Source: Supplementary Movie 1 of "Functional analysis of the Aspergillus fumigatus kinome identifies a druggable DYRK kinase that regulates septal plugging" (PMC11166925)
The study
The authors made a library of barcoded protein kinase null mutants of A. fumigatus, a mould that infects the lung, and screened it under stresses including low iron and antifungal drugs. They then followed up one kinase, YakA, and tested a small molecule, 1-ECBC (a beta-carboline), previously reported to inhibit the related kinase Yak1 of Candida albicans.

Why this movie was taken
To follow live hyphae after the compound is added. The hyphae express YakA tagged with GFP (green, reports where YakA is) and are kept under constant iron limitation; 1-ECBC is added (500 µM in the methods). Single panel, green fluorescence channel only, confocal microscope, 37 °C; a companion movie is bright field. The hyphae were followed for one hour after addition. No clock is printed and the frame interval is not stated. Scale bar 8 µm.

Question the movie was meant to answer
What happens to the YakA-GFP signal and to the hyphae over time after 1-ECBC is added under iron limitation?

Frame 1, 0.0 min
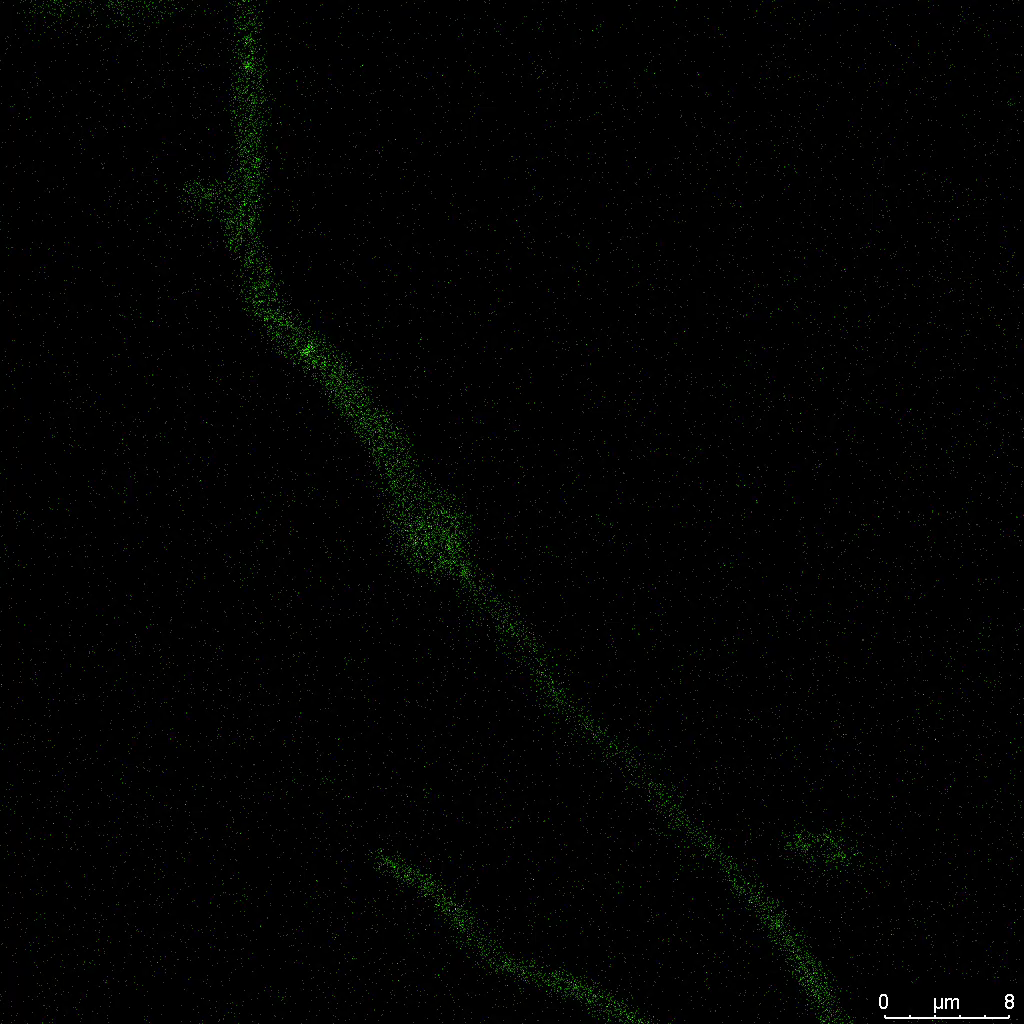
Aspergillus fumigatus grows as hyphae, walled tubes that extend at their tips. Septa divide them into compartments, and a central pore in each septum lets cytoplasm flow between neighbours. In filamentous ascomycetes, this pore can be plugged under stress or after damage. YakA belongs to the DYRK family of kinases, whose relatives in other fungi link nutrient and stress signals to growth. Here iron is scarce, which limits haem and iron-sulphur proteins and so strains respiration. The experiment adds 1-ECBC, which inhibits Candida Yak1 and docks into a model of its ATP pocket (PMC8536679), and asks whether the kinase moves or disappears and whether the hyphae keep growing.

At the start, the hypha already holds a little YakA at fixed places, above a faint, grainy cytoplasmic pool with no clearly outlined nuclei. The hypha is about 2 µm wide and passes through a rounded swelling of 4–5 µm, probably the germinated conidium. The plainest focus lies between this swelling and a short, rounded young branch. Weaker ones sit where the swelling narrows into the thin hypha and high in the upper hypha. In the companion bright-field movie a cross-wall is clear at the upper focus, and band-like structures lie at the other two, so YakA is probably at septa before any visible response. The neighbouring hypha ends in a smooth dome there, a true tip and a place to watch for extension.

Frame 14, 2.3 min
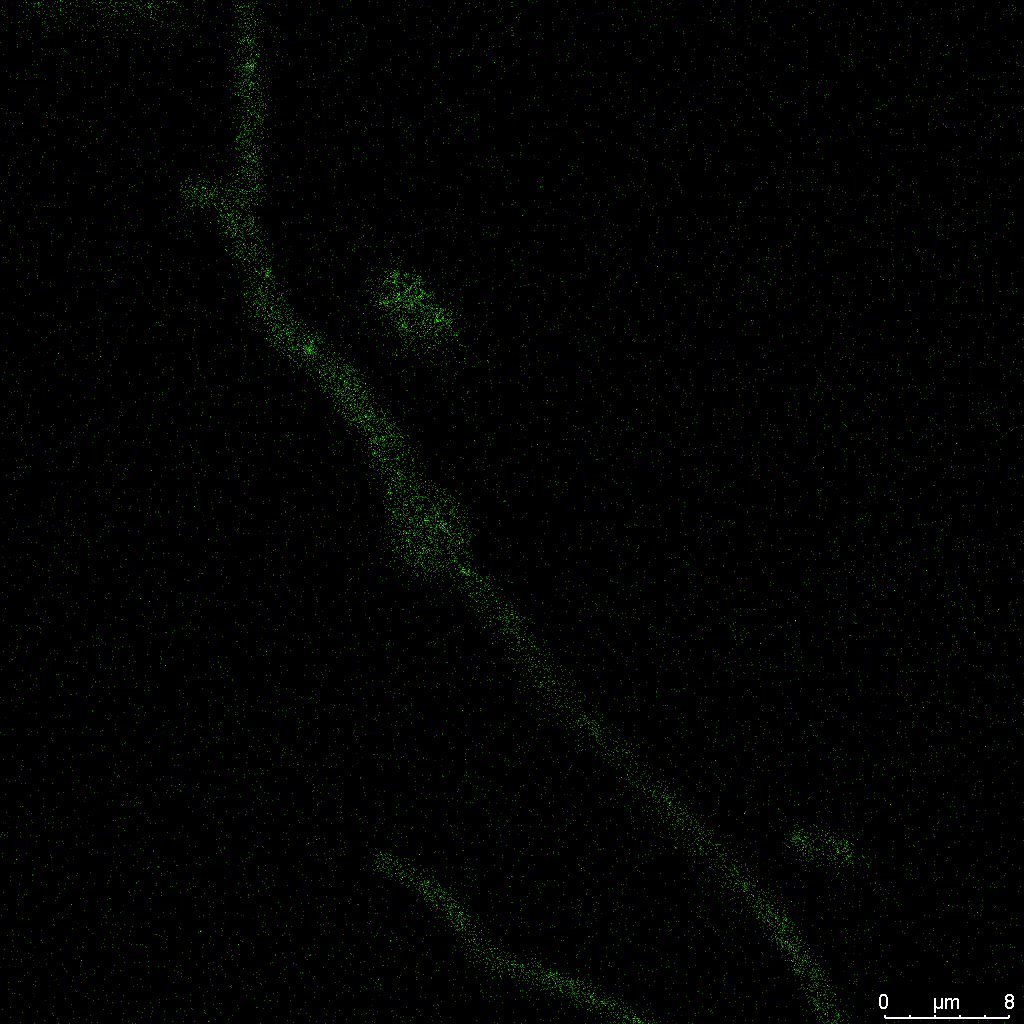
The hypha keeps YakA where it was: the dim, grainy cytoplasmic pool persists, with no clear loss or redistribution. The focus between the branch and the swelling stays in one place in every frame, as do the weaker spots at the swelling's neck and high in the upper hypha. This makes photon noise or drifting vesicles unlikely. The cross-wall clear at the upper spot in the companion bright-field movie, and the bands at the other two, make septal pores the most likely anchors.

Neither the side branch nor the neighbouring hypha's tip lengthens measurably. An interval this short cannot separate arrest from slow growth.

An irregular body about 5 µm across comes into focus beside the hypha, too fast and too detached to be growth. In bright field it is a granular clump, already present as a blurred shadow above the hypha at the start and sinking toward it. Precipitated compound is the likeliest identity, so its signal should not be read as YakA induction.

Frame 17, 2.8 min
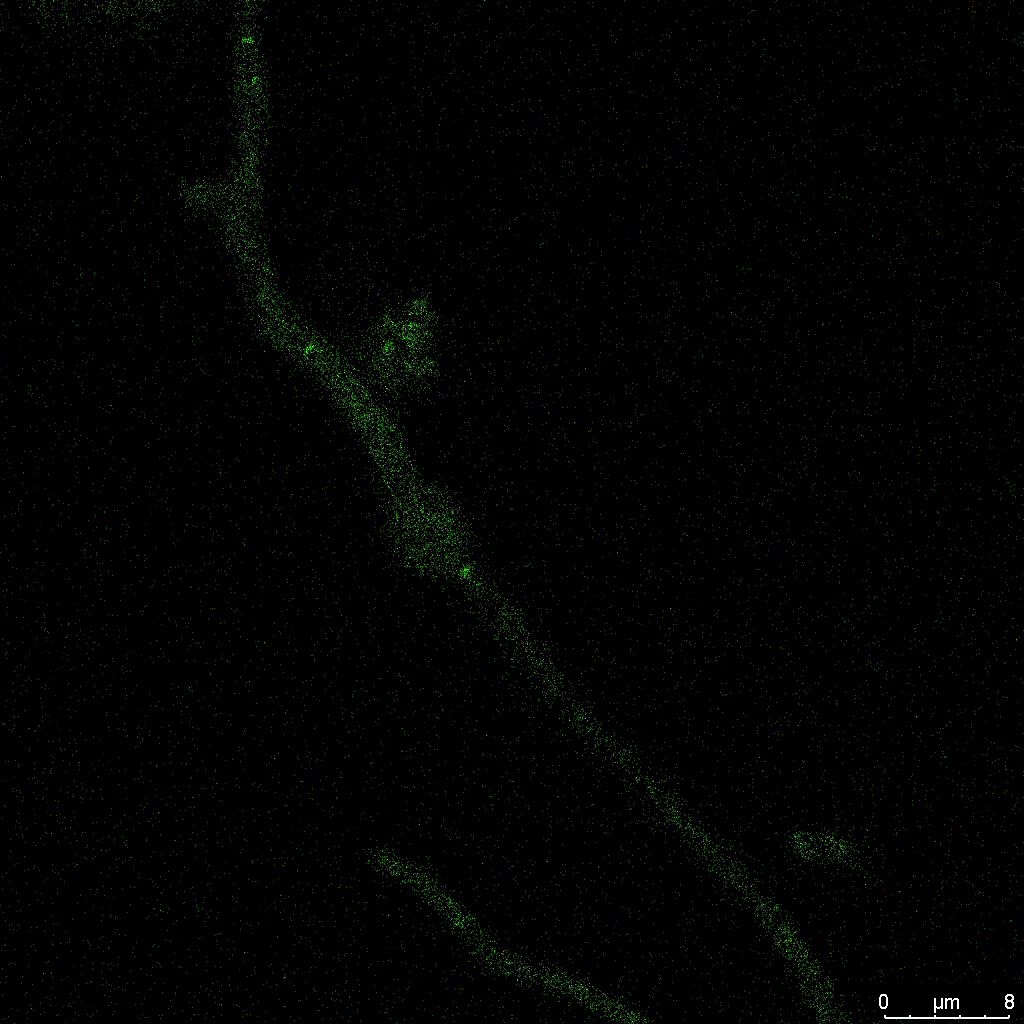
The hypha still holds most of its YakA in the dim cytoplasmic pool, with the same small share at fixed sites. The focus between branch and swelling persists unchanged. The fainter spot at the swelling's neck recurs in the same place and is brightest now, but this rests on one photon-poor frame, so it does not show that more YakA is being recruited. In other *Aspergillus* germlings a septum often forms near the base of the germ tube, so a septal pore is plausible here.

Two small spots higher in the hypha stand about 2.5 µm apart in these frames. The upper one has been there since the start and lies on a cross-wall visible in the companion bright-field movie. The other has no cross-wall and no fixed position, so it is probably a moving particle or noise.

The neighbouring hypha's tip shifts by at most about half a micrometre, too little to establish growth. The detached body turns, changes outline and drifts against the hypha, as loose material rather than a branch would.

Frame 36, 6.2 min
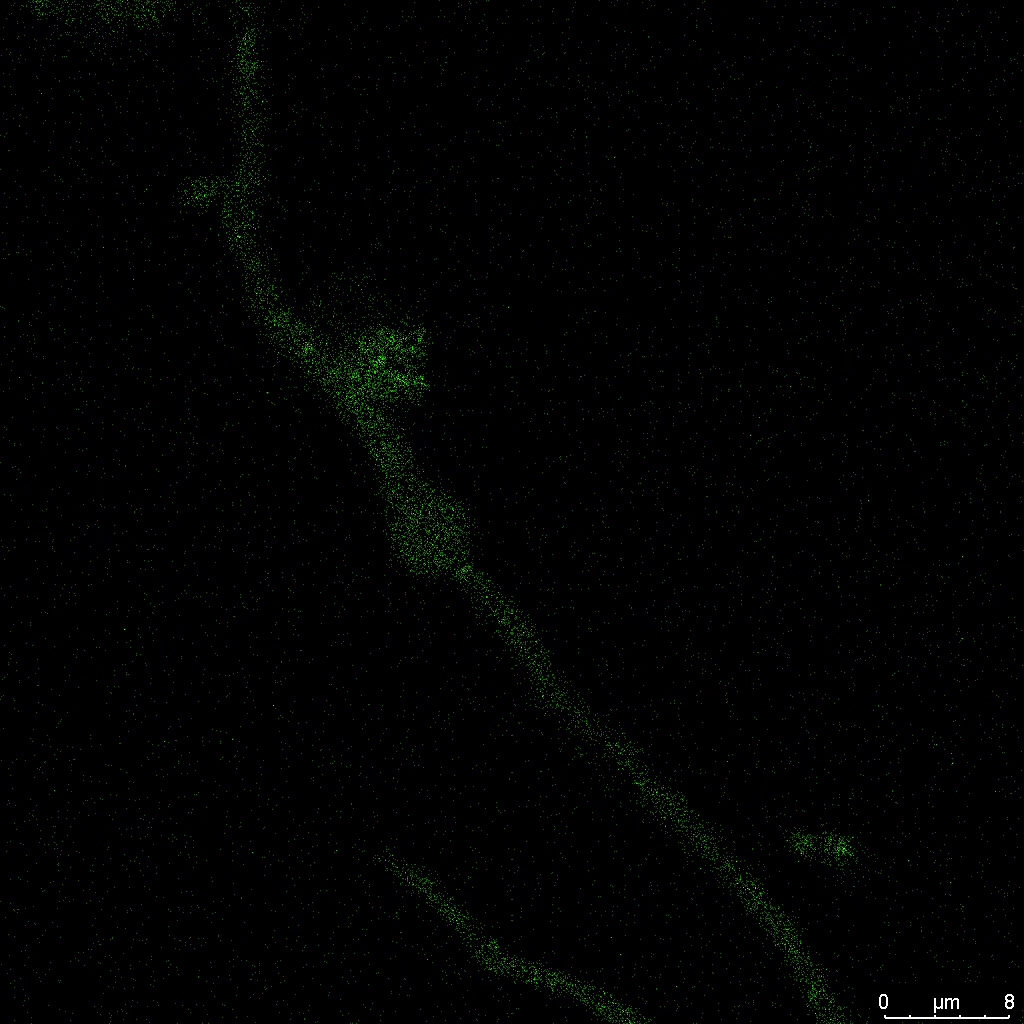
The hypha still holds YakA mainly in the cytoplasm, with the same small share at fixed sites. The spot at the swelling's neck falls back from its one bright moment to its earlier level and stays in place, so that brightening was a flicker rather than recruitment. The upper spot, on its cross-wall, dims and is indistinct now, and the second spot below it is gone. The focus between branch and swelling recurs at the same place but is weaker now. The cytoplasm of the upper hypha has dimmed with these two foci, so that stretch has probably slipped slightly out of focus and YakA need not have left.

Neither the side branch nor the neighbouring hypha's tip advances measurably in about six minutes. *A. fumigatus* tips growing actively at 37 °C would often cover a micrometre or more in that time, so growth is probably slow or stopped. Iron scarcity alone could explain this, and there is no untreated hypha for comparison.

The loose body has settled against the hypha, and its stronger signal is not evidence of YakA induction.

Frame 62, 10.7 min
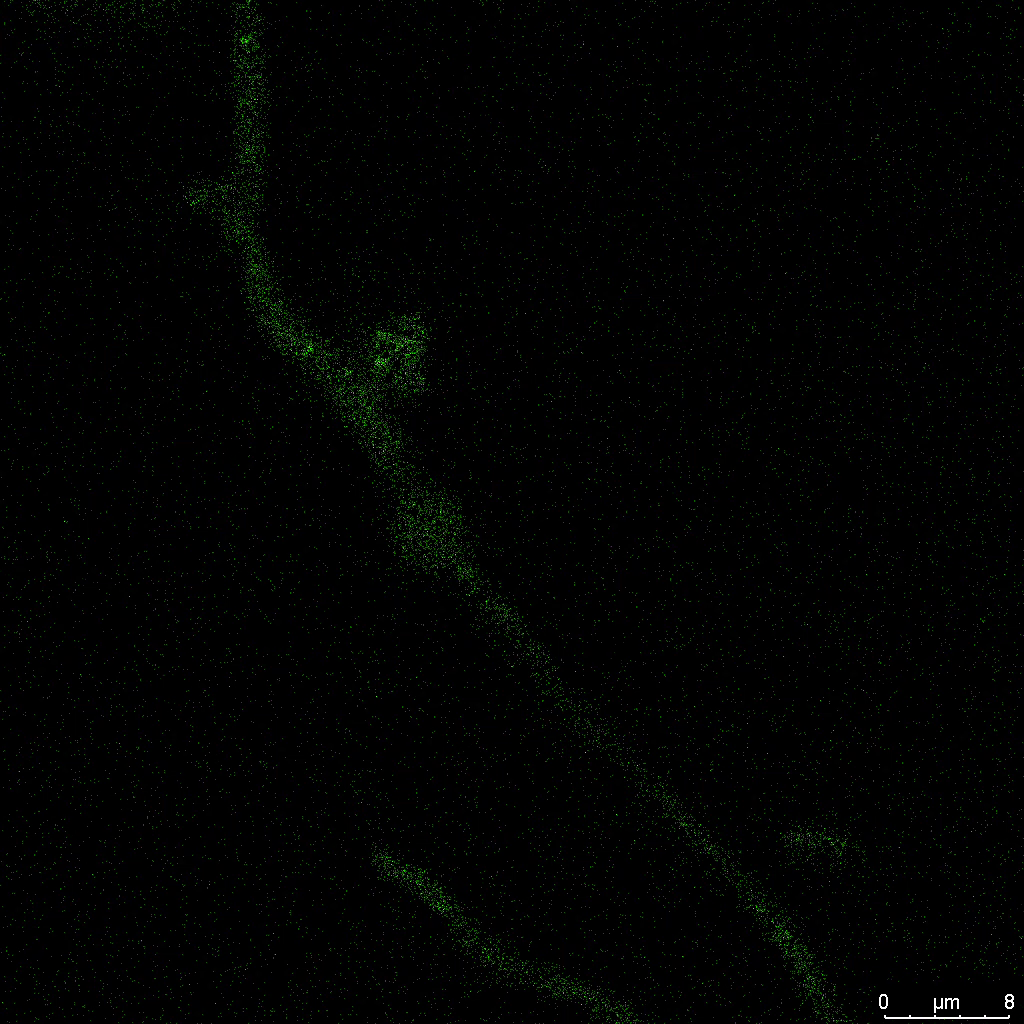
The hypha still keeps most of its YakA in the cytoplasm, with a small share at fixed sites. From about 7 to 9 minutes the branch-side focus and the upper spot sink to their weakest, and the surrounding cytoplasm of the upper hypha sinks with them while the swelling does not. Both foci return in their old places by about 10.5 minutes as that cytoplasm recovers. A focus shift explains this better than YakA leaving and coming back. The neck site, at a different height, recurs throughout with little change. The three sites lie roughly 17-20 µm apart along the hypha, a plausible spacing for septa.

The neighbouring hypha also brightens toward its end as the upper hypha recovers, while the swelling and lower main hypha dim, so this too is not evidence of YakA gain or loss.

That end is a blunt, rounded tip, yet it has not advanced measurably, and neither has the side branch. After nearly eleven minutes, slow or arrested growth is more likely, but its cause remains open.

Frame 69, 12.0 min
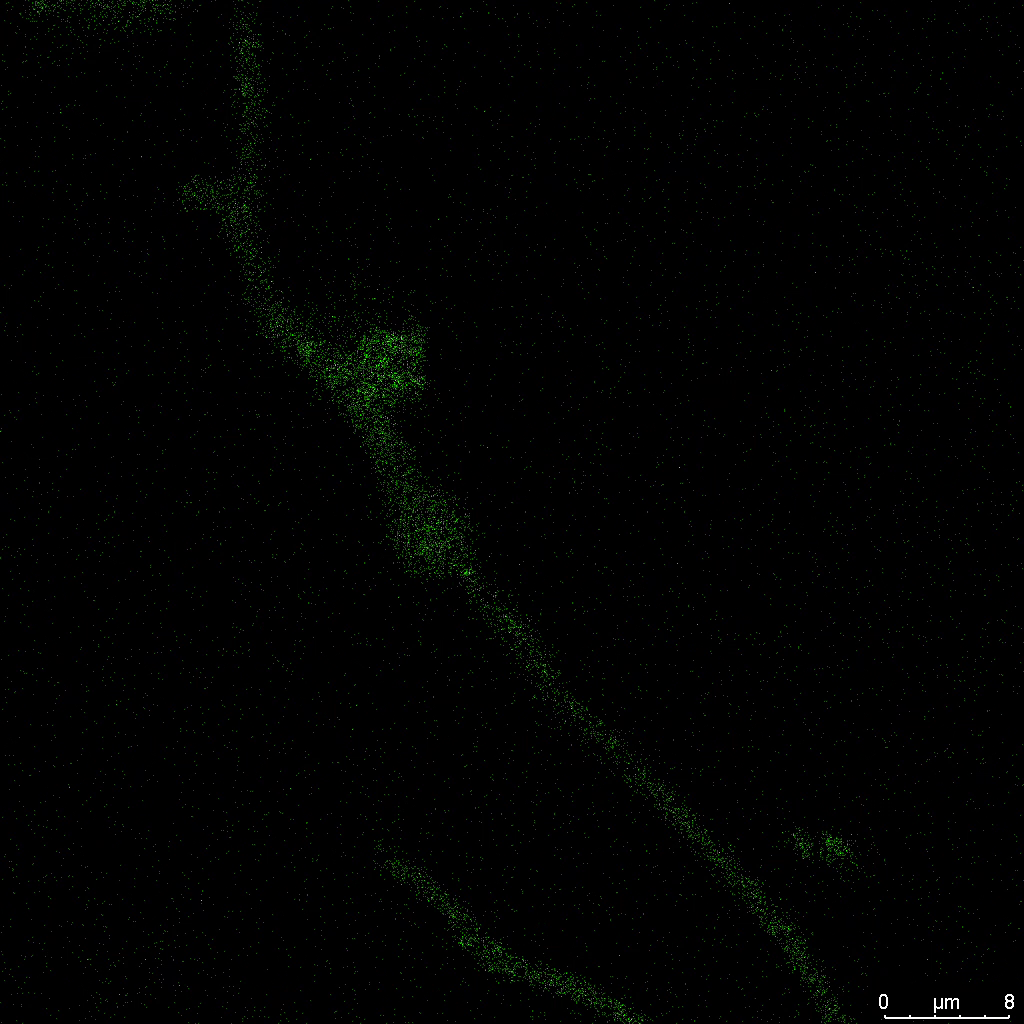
The hypha keeps the same arrangement, a large cytoplasmic pool of YakA with a small share at fixed sites, and the neck site is now better supported. The spot where the swelling narrows recurs from frame to frame, brightest about half a minute ago, while the focus between branch and swelling also stays put before weakening at the end. Because both are seen together for much of this minute, they are probably stable structures that hold YakA, most simply septal pores, rather than drifting vesicles. Their flicker still shows no lasting recruitment or loss.

The swelling and lower hypha regain signal while the upper hypha, its spot and the neighbour's end fade. This reverses the previous pattern, supporting a focus shift over YakA turnover.

The side branch looks up to half a micrometre longer, but it gains this almost at once and then stays the same, so it is probably better focused rather than growing. The neighbour's end does not advance, so growth still appears slow or stopped.

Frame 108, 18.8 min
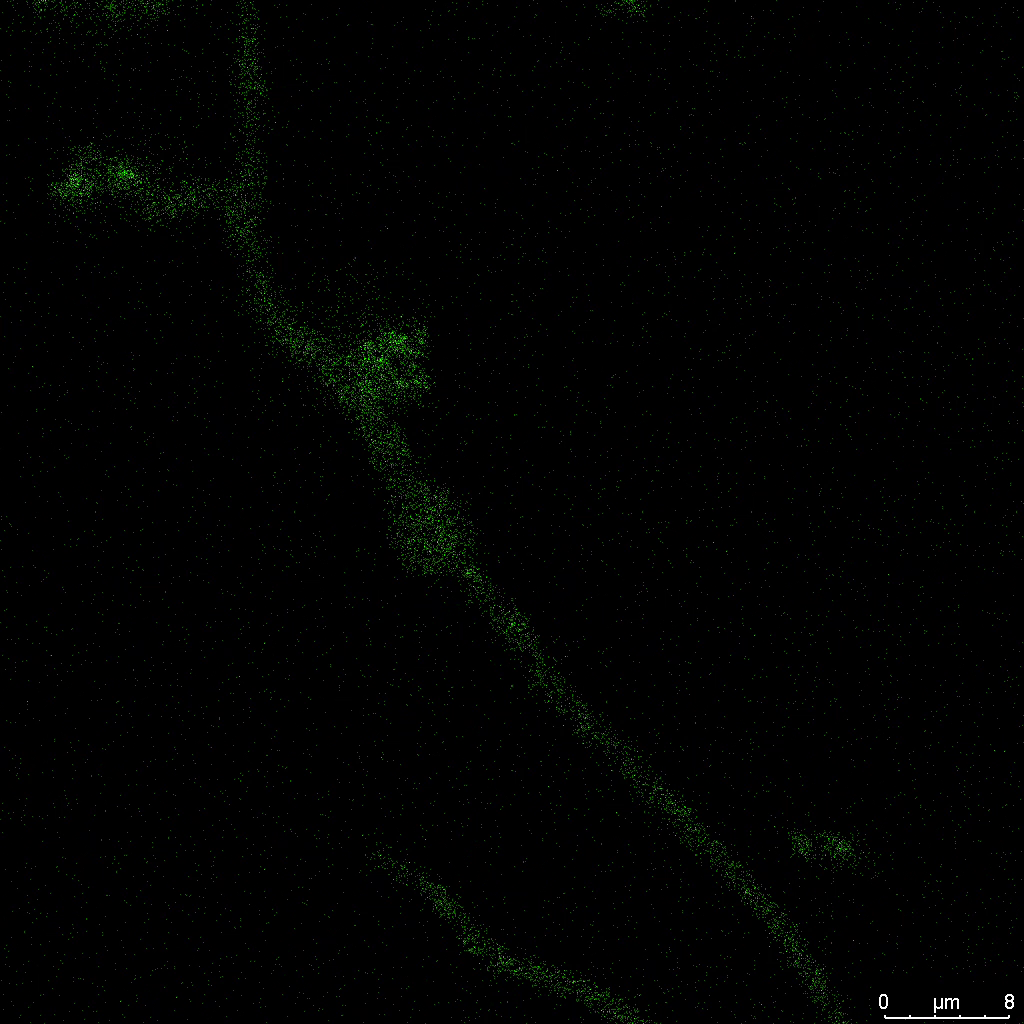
The hypha keeps YakA at its fixed sites. Between about 13 and 15.5 minutes, the branch-side focus, neck site and upper site are visible together, without migrating. The branch-side focus is no stronger than at the start, so this is persistence rather than recruitment there; the neck site brightens for a couple of minutes around 17 minutes and then falls back. All three have lost contrast now while the cytoplasmic pool remains; a focus shift or photon noise could explain this, so one frame does not show that YakA has left.

The side branch seems to gain about 8 µm, but it has not grown. Faint material appears beside it at about 15.4 minutes, and a lumpy, ragged body is there within a minute, then barely changes. In the companion bright-field movie a granular clump drifts in from open medium over a few frames and comes to rest against the branch, whose rounded tip stays intact in its old place. The clump is therefore not contents spilled from a burst tip; precipitated compound is likelier.

The neighbour's tip shows no steady advance, so growth still looks slow or stopped.

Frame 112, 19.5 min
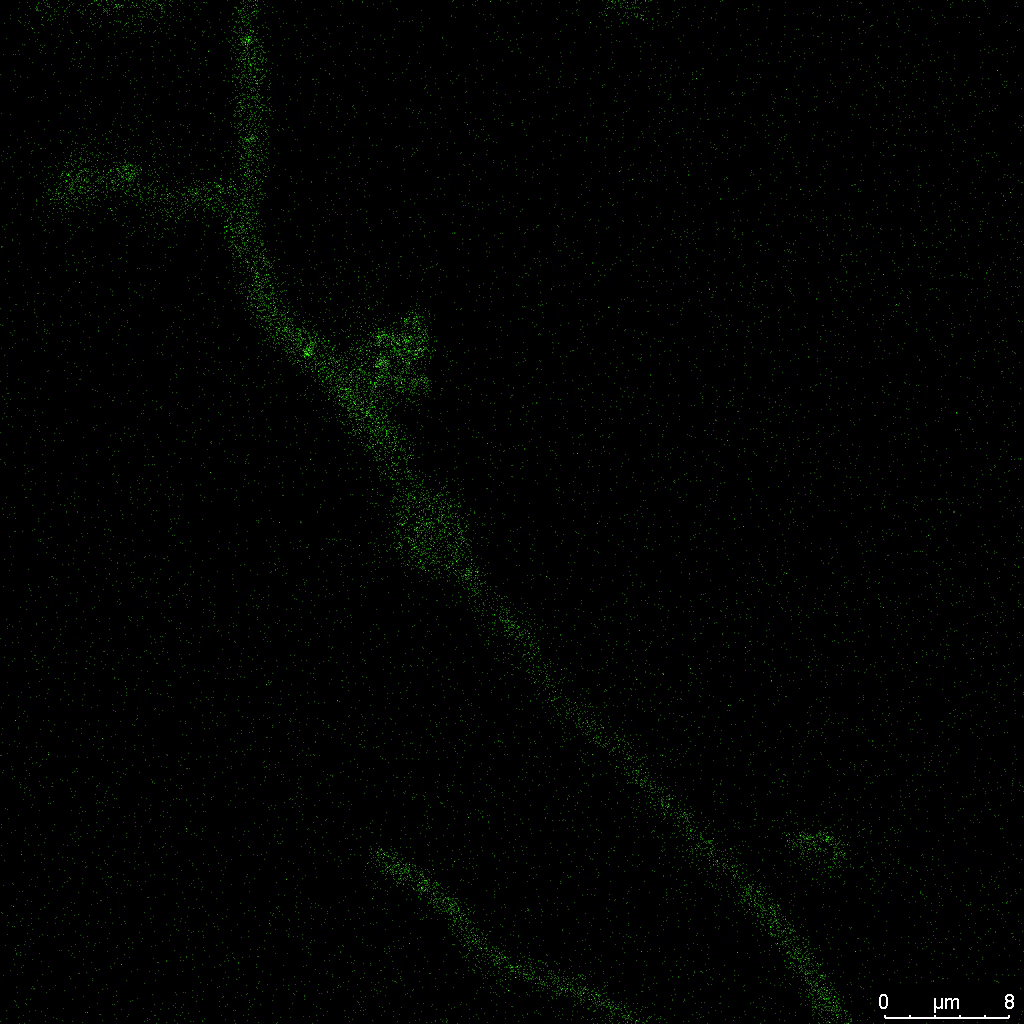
The hypha still holds YakA at its fixed sites, so their loss of contrast in the last note was not departure. The neck site is bright again within seconds, and the branch-side focus sharpens over the next half minute in its old place. The upper site is also visible now. The branch-side focus lies near the middle of the hypha's width, where a septal pore would sit, although there is still no septum marker.

The sites do not peak together, and the upper hypha and the neighbour's end become sharper while the swelling, loose body and ragged material by the side branch dim. A small focus shift explains this better than YakA binding and release at each site, so the sharper foci are not evidence of new recruitment.

The ragged material fades without lengthening, and the neighbour's end becomes clearer without advancing. Neither shows growth, but under a minute is too short to test it.

